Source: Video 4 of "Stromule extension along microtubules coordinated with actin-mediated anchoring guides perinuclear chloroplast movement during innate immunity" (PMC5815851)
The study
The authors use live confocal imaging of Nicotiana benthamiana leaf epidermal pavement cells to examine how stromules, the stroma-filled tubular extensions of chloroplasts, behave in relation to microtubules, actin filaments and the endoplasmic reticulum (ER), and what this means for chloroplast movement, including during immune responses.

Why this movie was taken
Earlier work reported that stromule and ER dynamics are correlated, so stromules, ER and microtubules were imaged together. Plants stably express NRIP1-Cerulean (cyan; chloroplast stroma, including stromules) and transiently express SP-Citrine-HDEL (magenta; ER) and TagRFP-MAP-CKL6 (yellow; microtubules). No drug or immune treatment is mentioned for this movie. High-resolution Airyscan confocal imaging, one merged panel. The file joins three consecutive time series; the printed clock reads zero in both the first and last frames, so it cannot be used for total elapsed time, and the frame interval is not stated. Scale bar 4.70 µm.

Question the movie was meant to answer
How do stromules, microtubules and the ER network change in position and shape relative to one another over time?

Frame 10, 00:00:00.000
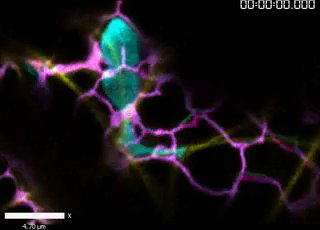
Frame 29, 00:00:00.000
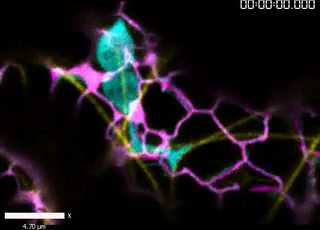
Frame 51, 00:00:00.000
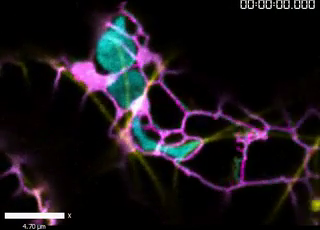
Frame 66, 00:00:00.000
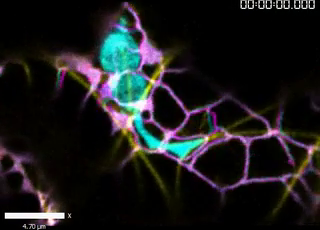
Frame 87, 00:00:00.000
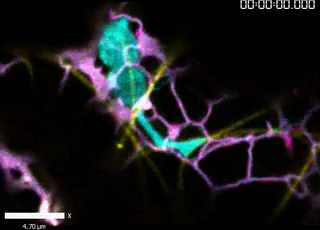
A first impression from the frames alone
The stromule reuses one branch site and swaps its main arm between two microtubule tracks. Frames: the tip forks onto the second microtubule, and that side point retracts, returns and sharpens at nearly the same place. By frame 113 the whole distal arm lies on the second filament and the main-bundle arm is gone. From about frame 143 a new triangle points back along the main bundle, the mirror image of the starting shape. Inference: the junction acts as a reversible switch point, where a side contact can become the main arm without the stromule retracting to the body. The final step of the switch falls at the join between series and was not filmed.

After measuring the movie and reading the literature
Stromule trades one arm for another between microtubules
In one filmed case, a chloroplast's tubular extension lying where two microtubules diverge shortened its arm toward one microtubule while regrowing a side point toward the other, and later put a new point back toward the first.

The tests that would establish cause are missing: no rotated-filament control, no inhibitor comparison and no actin channel. What follows is one stromule.

It lies where a microtubule bundle and a second microtubule diverge. The first reader said that its side branch returns at the same site and that its main arm swaps filament, then starts to swap back.

The basic events are there. The 168 frames contain 90 distinct images in three series. A point grows toward the second microtubule in series 1, shrinks, is gone at frames 77-81, and regrows by frame 109. While present it lies a median 0.12-0.14 um from that filament, despite about 0.8 um of drift. In frames 81-109 it lengthens by about 1.8 um while the other arm shortens by about 1.2 um, at all three thresholds.

Opposite change is not a rule even here. It is clear in 2 of 5 episodes (frames 42-81 and 81-109), doubtful in frames 137-167, and absent in frames 10-23 and 113-128, when the other arm stays or also lengthens.

Three parts of the account need correcting. Most of the exchange was filmed before the join. In series 3 the new shaft runs 0.35-0.8 um beside the visible second filament, converging toward the tip, rather than on it. And the return is partial: a new point grows toward the main bundle, but the down arm thins and stays faintly visible.

The best reading is ordinary: two tips of one stromule, each contacting its own microtubule, with the site reused because the same filament stays beside it. This is inferred. The ER is a serious rival, since tips sit at ER corners for long periods, though at frames 105-109 the arm passes the ER tubule along the filament line.

No other movie of the five opened repeats the sequence. Three show related parts: a fluctuating branch in Video 3, a beak alternating between corners in Video 1, and a fork resolving to one arm in Video 2.

The source paper used this stromule in Fig. 2C, with arrows on the growing down branch, and reports branches at microtubule junctions and transfer between microtubules. It does not, in the passages read, describe the loss of the other arm, the earlier loss and return, or the late regrowth. Later papers treat branching as known and often ER-aligned. This is a well-resolved single case of a known behaviour. Whether arm lengths are coupled would need many timed branched stromules, with actin marked and microtubules removed.

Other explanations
1. ER shapes or pulls the tips (about 0.25, possibly together with microtubules). For: tips sit at ER corners for most of frames 14-104; ER-aligned branching is published. Against: the arm passes the ER tubule at frames 105-109 (Fig. 2C 219 s). The ER-to-tip distance was judged by eye, not measured.
2. Actin anchor at the branch node (about 0.1, or additional). For: the source shows actin anchors at kinks and, in its Fig. 8B legend, a branch point on an actin filament. Not testable here.
3. Passive redistribution during drift (contributory, about 0.1). For: the left microtubule junction drifts about 1.2-1.4 um over the file. Against: opposite changes of more than 1 um remain after drift correction in frames 81-109.
4. Focus or threshold artefact: rejected for frames 81-109 (three thresholds agree); not rejected for the late down-arm retraction in series 3.

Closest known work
Nearest: PMC5815851 (source; opened in passages): branches at junctions of two microtubules, transfer between microtubules, and this very branch extending. Left as new: the loss and return of the branch beside the same filament, and opposite arm changes in 2 of 5 episodes of one stromule.
PMC10726010 (opened in passages): restates that stromules branch by aligning with ER tubules (citing Schattat 2011a, not opened). Same kind of branching, different track.
PMC11094753 (opened in passages): stromules extend, branch, kink and retract in seconds to minutes. No track exchange in passages read.
PMC4719081 (opened in passages): background on cytoskeleton; cites Gunning 2005 on retraction, anchoring and branching, not read.
PMC3573032 (search result abstract only): cargo switching between filaments at intersections; not stromules.

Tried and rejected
Not run: rotated or mirrored microtubule masks (the control the first reader asked for), ER-to-tip distance, inhibitor comparison (Video 5). With two independent side-point appearances on one stromule, a mask test would have little power. Tried and rejected: global registration of mean microtubule images gave an unlikely offset, so the left microtubule junction was used for drift; automated tracing of the second filament in series 3 jumped between filaments, so only averaged row profiles are used; the series 3 negative correlation is discounted because a faint tail persists below threshold; the Video 1 correlation (0.76 in the reciprocal sense) saturates at the mask edge and is qualitative only. One analysis script failed and was rerun. Literature search covered open-access titles and abstracts.

